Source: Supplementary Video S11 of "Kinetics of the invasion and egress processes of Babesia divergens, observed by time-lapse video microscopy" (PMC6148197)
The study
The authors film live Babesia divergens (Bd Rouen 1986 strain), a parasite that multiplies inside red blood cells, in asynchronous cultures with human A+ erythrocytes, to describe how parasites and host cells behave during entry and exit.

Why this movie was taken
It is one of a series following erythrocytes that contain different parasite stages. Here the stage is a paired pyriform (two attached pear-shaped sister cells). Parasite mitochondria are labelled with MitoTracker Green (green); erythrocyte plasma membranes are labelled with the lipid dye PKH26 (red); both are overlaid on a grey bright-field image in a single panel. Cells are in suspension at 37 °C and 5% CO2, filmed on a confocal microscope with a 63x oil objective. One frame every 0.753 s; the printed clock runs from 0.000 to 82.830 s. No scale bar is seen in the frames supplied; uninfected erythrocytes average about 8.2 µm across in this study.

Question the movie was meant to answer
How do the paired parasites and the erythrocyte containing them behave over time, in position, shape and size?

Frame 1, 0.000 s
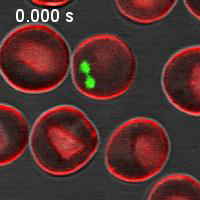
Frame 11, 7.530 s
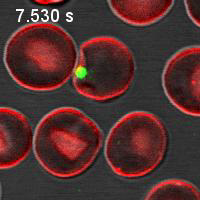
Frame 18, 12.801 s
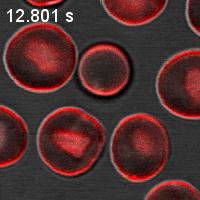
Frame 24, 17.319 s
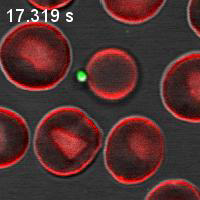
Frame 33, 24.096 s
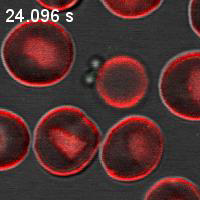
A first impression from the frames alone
The rounded host looks too wide for rounding at constant volume, suggesting fast swelling before haemoglobin loss. Seen: the outline narrows by about 20% between roughly 10.5 and 12 s, levels off as a near-perfect circle, and paling starts about 1 s later. Established: a typical erythrocyte (about 90 fL, about 135-140 square µm of membrane) would become a sphere of about 5.6 µm at constant volume, and about 6.5 µm if it swelled until its membrane was taut. Inference: scaled to neighbours averaging about 8.2 µm, the rounded host is roughly 6-6.4 µm, nearer the taut value. The earlier notes read this step as rounding without volume change. The geometry instead allows water entry within seconds, which would make osmotic swelling part of opening the cell. The scale is indirect and this host's own volume is unknown.

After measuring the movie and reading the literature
Swelling during host-cell rounding is not proven
When two Babesia parasites break out, their red blood cell rounds into a ball in about five seconds, but its width in a single optical slice cannot show whether it swelled, and it seems to lose haemoglobin while narrowing rather than afterwards.

The tests that would settle this claim, a calibrated volume and an osmotic protectant, cannot be run on these movies. Of the tests that can, the order of events came out against the claim, and the geometry is inconclusive.

A paired Babesia divergens parasite pushes on its host from inside, and the red cell changes from a wide disc to a small circle. This is real. The host's width falls from about 60.6 to 45-46 pixels, 24%, while three neighbours hardly change. It begins at 7.5 s with the inward fold and loss of the central dimple signal, not at 10.5 s. Rounding with a smaller width occurs in 5 of 5 live movies examined.

Is the ball too wide for its contents? A normal disc of this width would become a 43.7-pixel ball at constant volume, or 50.8 pixels with all its membrane taut. The measured 45.9 gives a volume ratio of 1.16, with a range from 0.87 to 1.61. All five events start above the constant-volume value, but three lie within error, one of these falls below it a frame later, and two exceed what their membrane should allow, so the normal-disc template or the sphere assumption fails there.

The optical slice adds doubt. At one focus shift the emptied S11 cell looks 13% wider while neighbours do not, so the earlier slice may have missed its widest part. That favours swelling. Yet later the oval ghost changes width with almost no change of focus.

Swelling before haemoglobin loss is not supported: 0 of 4 assessable movies show it. The S11 interior looks equally dark until about 13 s, but a cell that thickens and narrows should darken. Density multiplied by area stays at baseline to 10.5 s, is 4 SD below by 11.3 s and 6 SD below by 12.8 s. Lensing by the round cell may contribute.

What is seen is a fold, rounding and paling that overlap. Leakiness is inferred from a later study of this species, which opened the same sequence at higher speed, attributes rounding to permeabilisation, and sees it with cytochalasin D when parasites cannot leave; it does not mention swelling. The source paper calls the step contraction, and none of its six figures shows this event or plots volume. Host or vacuole swelling is known in Plasmodium.

What remains as new is a question: whether volume rises during these seconds. It may, but this movie cannot say.

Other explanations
1. Constant-volume rounding, with about a quarter of the membrane hidden in folds or around parasites. FOR: S11 45.9 against 43.7 px; S6 1.13 then 0.93. AGAINST: S11 ghost regains about full area if spherical. 35%.
2. Not a sphere: a flattened cell whose outline overstates volume. FOR: S8 and S13 exceed the full-area limit; later ghosts are oval. AGAINST: dark halo and circular outline at f17-19. 35% as main cause of any excess.
3. Slice misses the widest part, understating width. FOR: 13% widening at the single focus shift. AGAINST: 1 event, and later width changes without focus shift. 60% that some bias exists; it works in favour of swelling but makes the number unusable as volume.
4. Unusually full or atypical host. FOR: cell-to-cell spread is as large as the claimed excess; template fails in 2 of 5. 35%.
5. Lensing, not leakage, causes the proxy fall at f16-18. FOR: bright ring and dark halo then. AGAINST: decline continues as the halo fades. 30%.
Rivals overlap and do not sum to 100%.

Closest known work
Nearest: PMC12872469 (opened; preprint PMC10002801 seen in search only). Same species; deformation, rounding in 2.6 +/- 3 s, reduced diameter, permeabilisation as probable cause, phalloidin entry. No match for 'osmotic', 'swell' or 'spher'. Left as new: only the untested volume question and the rough timing of haemoglobin loss within rounding.
PMC3564835 (opened): P. falciparum; vacuole swells over minutes, host cytoplasm shrinks, egress is sensitive to osmotic pressure. Differs in compartment and time.
PMC5824807 (opened): P. berghei gametocytes; host swelling first, 66 and 375 s before vacuole rupture in two events. Differs in genus, stage, time.
PMC8778525 (not opened, abstract): bacterial alpha-haemolysin swells human red cells before lysis.
Source PMC6148197 (opened): contraction and paling, no volume.

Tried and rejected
Full-outline tracing of neighbours failed where cells touch, replaced by circle fits. Threshold segmentation measured outer edges, 8-10 px larger. First outlines of S8 and S13 sat partly inside the cell, so all four movies were refitted; S8 initial width still varies (SD 2 px), S12 and S13 starting shapes are not circular. Absolute scale from the Fig 4 bar not adopted: zooms seem to differ (inference). Dark-ring radius as equator rejected: it changes with refraction. S12 density before f136 discarded (background failed). Focus-dependence test on f60-111: no correlation, but focus hardly varied there, so it is weak. Two searches found no host-volume report for Babesia egress.

